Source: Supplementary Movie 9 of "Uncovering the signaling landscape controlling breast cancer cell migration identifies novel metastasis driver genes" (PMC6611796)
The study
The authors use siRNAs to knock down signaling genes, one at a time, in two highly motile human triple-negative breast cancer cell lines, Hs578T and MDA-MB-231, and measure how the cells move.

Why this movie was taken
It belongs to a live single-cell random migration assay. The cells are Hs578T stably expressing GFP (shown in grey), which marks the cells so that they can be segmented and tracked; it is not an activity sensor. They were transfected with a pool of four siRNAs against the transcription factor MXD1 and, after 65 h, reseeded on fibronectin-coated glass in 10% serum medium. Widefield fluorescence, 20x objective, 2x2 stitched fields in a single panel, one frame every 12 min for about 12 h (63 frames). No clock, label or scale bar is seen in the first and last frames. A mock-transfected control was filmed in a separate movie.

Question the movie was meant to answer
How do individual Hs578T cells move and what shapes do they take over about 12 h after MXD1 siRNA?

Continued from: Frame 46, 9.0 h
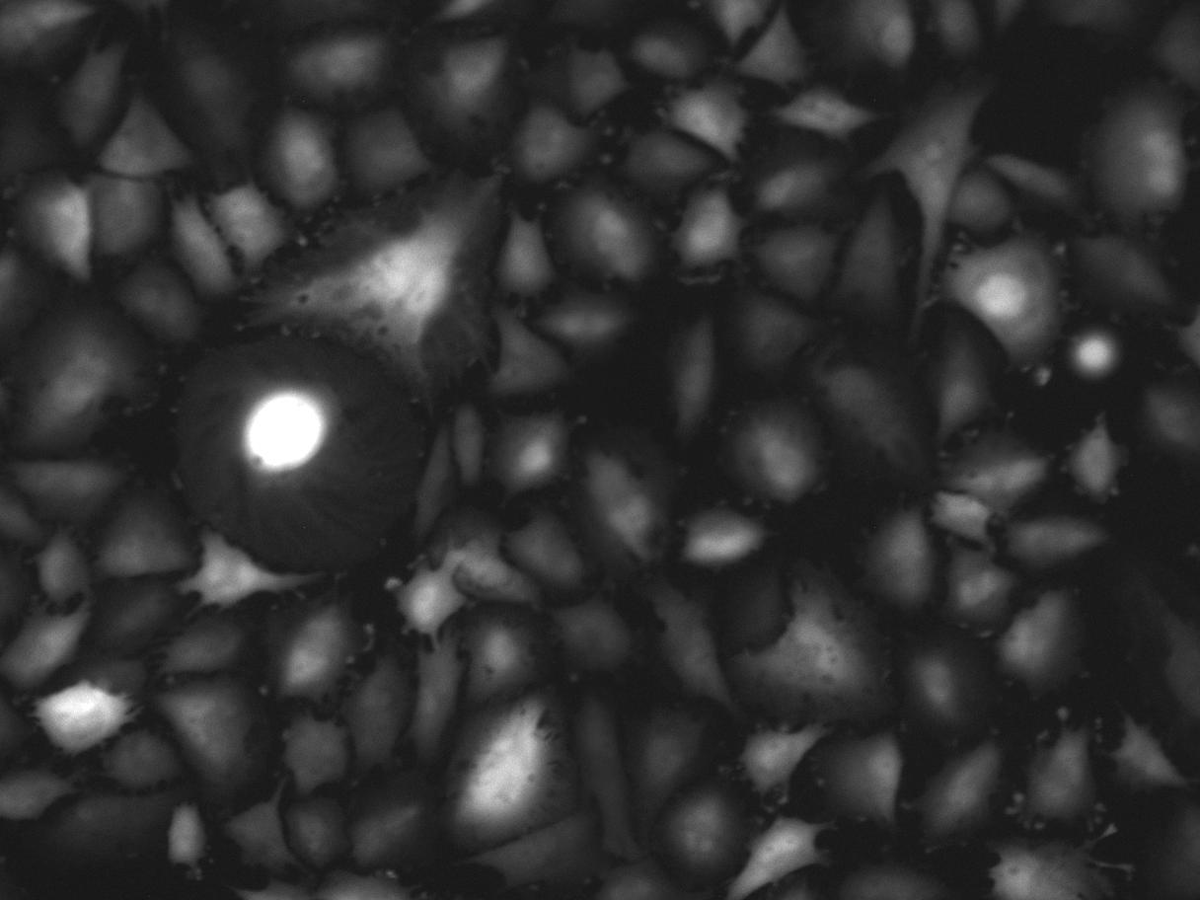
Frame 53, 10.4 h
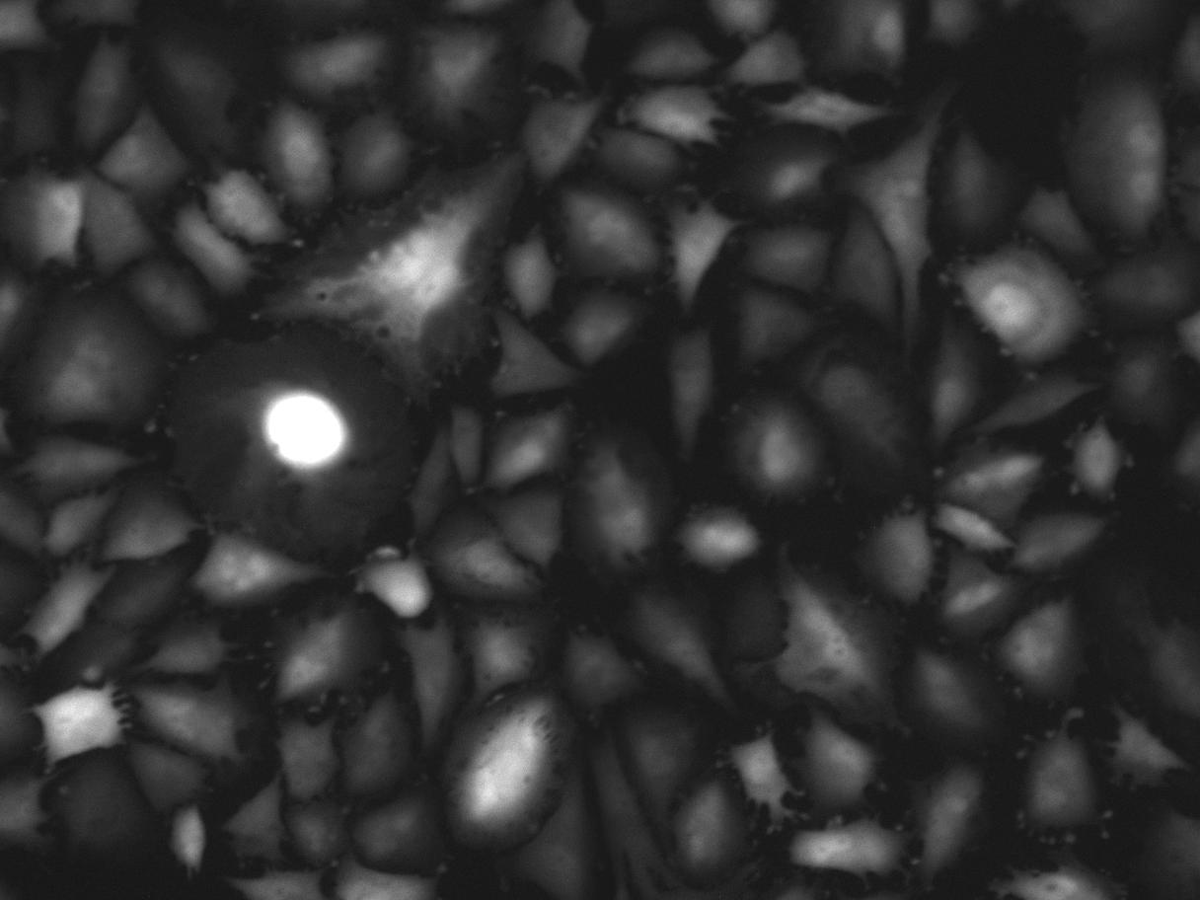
The rounded cell beside the bright-centred cell divides: its sphere is replaced by a closely spaced pair of smaller bodies by 9.2 h, which elongate apart and begin flattening by 9.4 h. By 10.4 h two dim, spread cells, probably the daughters, lie where it stood. This supports mitotic rounding over the death or detachment I left open at 9.0 h. With the earlier division below the giant, it shows that cells here can still divide and their daughters re-adhere after MXD1 siRNA.

Below the giant, the spiky small cell withdraws from its dimmer neighbour and compacts into a smooth, bright body with small knobs left at one side, probably because contraction outpaces adhesion. The other small cell, star-shaped at 9.0 h, instead fills in between its points and becomes a smooth wedge, so its thin process did not lead to travel.

Near the lower margin, a bright spindle reorients between 9.6 and 10.0 h into a blunt bar and shifts sideways, a local change of polarity. The giant's thick body turns and drifts back toward the centre, while most cells still hold their places.

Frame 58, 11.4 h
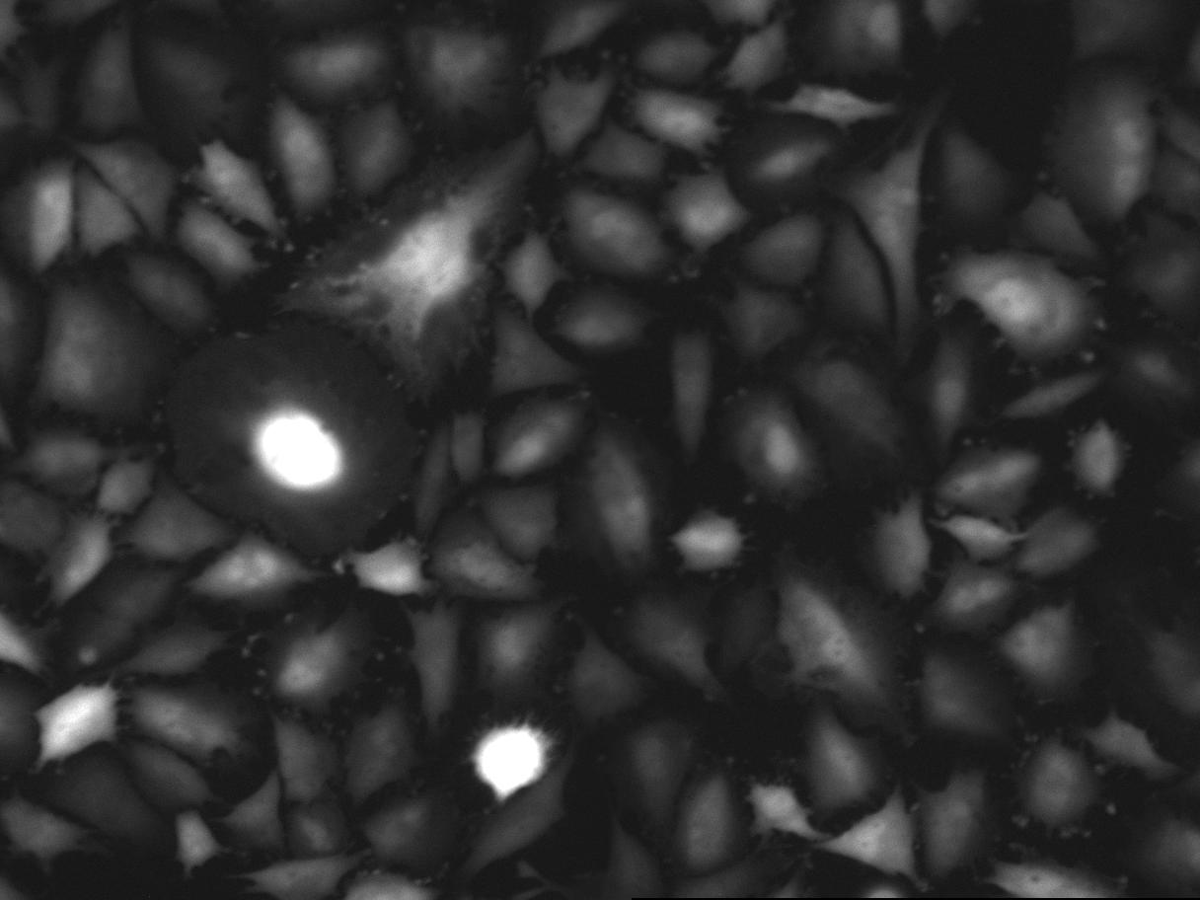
A large oval cell near the lower margin abruptly gives up most of its spread area. It holds its outline until 11.0 h, then contracts by 11.2 h into a compact body, and by 11.4 h it is nearly round with a spiky rim and one pointed attachment. Its GFP looks brighter probably because the cytoplasm has become thicker, not because expression rose. Retraction fibres around a rounding cell fit mitotic entry, as in the two cells that divided earlier, but no daughters are visible, so collapse or detachment remains possible. A dim neighbour broadens into the vacated space, suggesting that contact had limited its spreading.

The small cell that compacted beneath the giant re-extends points by 10.8 h and flattens along the giant's edge by 11.4 h, so its adhesion loss was reversible. Near the lower margin, the blunt bar opens into a triangle while a spiky neighbour moves down to meet it. Most other cells remain in place.

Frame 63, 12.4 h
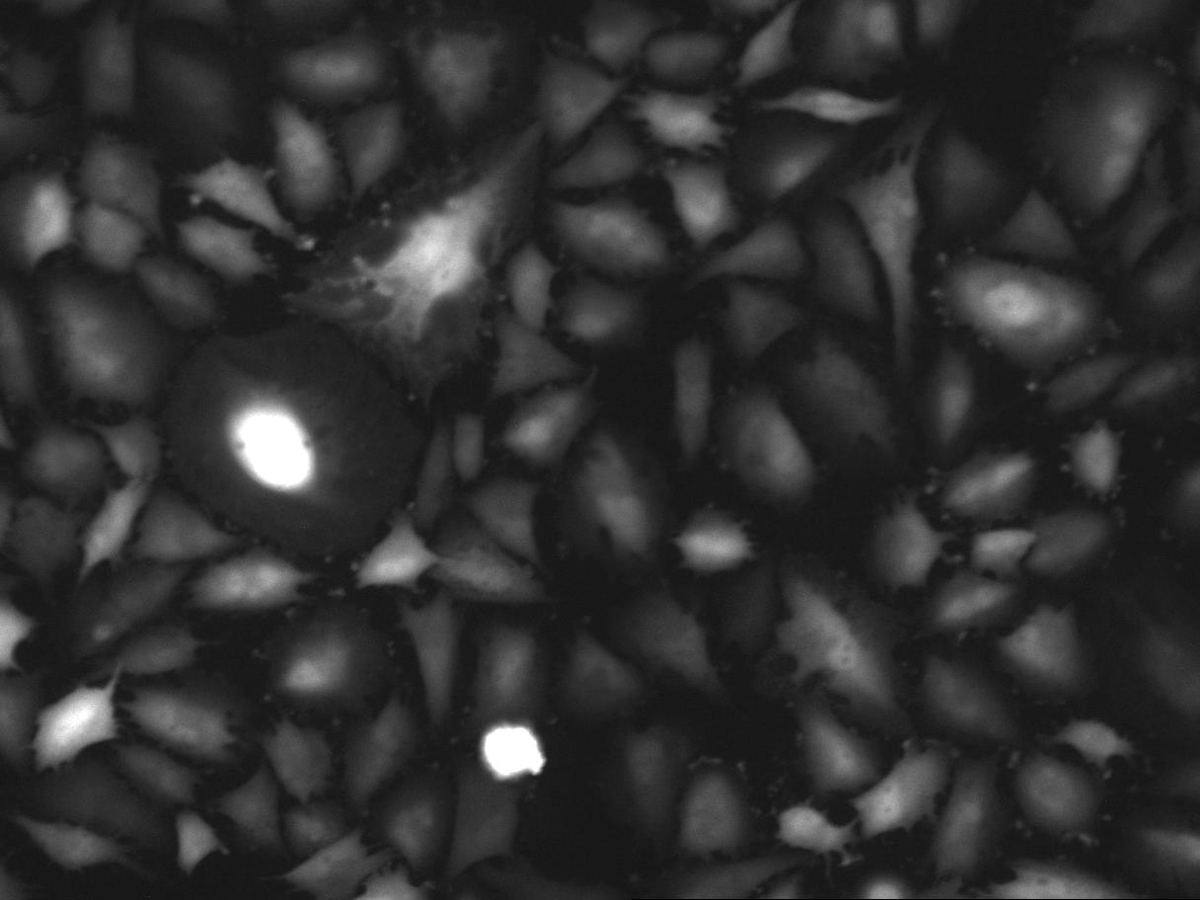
The cell that contracted near the lower margin stays compact but still has not divided. It withdraws its pointed attachment and most of its spikes by 12.0 h, loses the rest by 12.2 h, then bulges at one corner by 12.4 h. The two earlier dividing cells formed pairs about 0.6 and 1.0 h after contracting, whereas this one is still single at 1.2 h, so it is only a little late by that measure. Slow mitosis in a large cell, early cytokinesis or blebbing before death all remain possible, since saturated GFP hides its interior. The dim neighbour pulls back toward one side and reopens a gap, so its spread into the vacated space was temporary.

Nearby, the spiky cell meets the triangle and compacts, while the triangle turns into a blunt bar and shifts away, probably repolarising after contact. The small cell at the giant's edge re-anchors there with a new upward point by 11.6 h. The giant's thick body elongates and drifts away from its neighbour within an unchanged lamella. As the movie ends, shape change still exceeds travel for most cells. Mock-transfected cells at similar numbers go about three times as far in 6 h, so the restricted travel agrees with an effect of MXD1 siRNA, though one movie of each cannot prove it.

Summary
These crowded Hs578T cells reshape themselves by protruding lamellae, gripping fibronectin and contracting, but they rarely combine these actions into sustained crawling. At 0 h, most are spread, compact and in contact. Through 3.4 h, their edges advance and withdraw while most keep their neighbours. Some polarise briefly: a spindle opens a fan-shaped lamella by 4.8 h, and two cells near the lower margin slide apart between 6.2 and 7.6 h, each moving nearly a cell diameter, before turning or slowing. Points and tails form, but many later retract or fill in, probably as adhesion and contraction are rebalanced.

The giant bright cell keeps a broad lamella while its thick centre drifts and changes shape. Two cells round up and divide, one forming a pair at 6.4 h and one at 9.2 h, and both sets of daughters spread again. A large oval cell contracts abruptly between 11.0 and 11.2 h, but its fate is unresolved. GFP shows neither the knockdown itself nor the cells' signalling.

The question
The movie answers this largely for movement and partly for cause. After MXD1 siRNA, most cells change shape more than position: the typical cell ends only about 0.4 of a cell diameter from where it was 6 h earlier, and roughly one in six goes farther than a diameter. In the mock-transfected movie the typical displacement is about 1.5 diameters, more than three times as far. Ovals and polygons dominate at 0 h; spindles, triangles and spiky or star-shaped cells recur at 3.4, 6.2, 10.4 and 12.4 h, often temporarily. By a coarse outline, fewer cells than in the mock are more than twice as long as wide (about 15% against 27%). Few cells show a lasting front and tail, although one long-tailed cell keeps its elongated form from 3.4 to 12.4 h.

Crowding alone is unlikely to explain this, because the mock field holds a similar number of cells, although they cover somewhat less of it. The comparison fits reduced motility and more compact shape after MXD1 siRNA. It remains one movie per condition, without knockdown measurement, replicates or separate siRNAs, so MXD1 loss is supported as the cause but not proved.

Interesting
First, only two divisions are clear among about 110 cells in 12 h, whereas spherical, rounded cells appear about eight times as often in the mock movie, and several of those become pairs. This is unexpected, because MXD1 normally opposes MYC and cell proliferation (PMC5342496), so its loss might have been expected to favour division. Slower cycling, siRNA toxicity, contact inhibition or field-to-field variation could explain it, and some rounded mock cells may be dying. I am confident of the difference between these two films but not of its cause; cell-cycle and histone reporters with separate siRNAs would test it.

Second, the giant cell's thick centre wanders inside a nearly fixed lamella (3.4–12.4 h). This could mean that nuclear positioning is uncoupled from crawling, perhaps in a polyploid cell. A giant cell in the mock movie also reshapes and turns its thick centre inside a broad lamella, so this is probably a property of giant cells and not of the knockdown. Nuclear and actin markers, DNA-content measurement and myosin or microtubule inhibition would test it.

Third, the large oval cell is still single 1.2 h after contracting, whereas the two dividing cells formed pairs about 0.6 and 1.0 h after contracting. This could be slow mitosis, collapse or death. The contraction is certain, its cause is not, and saturated GFP hides the interior. Longer filming with histone and caspase reporters would separate these.

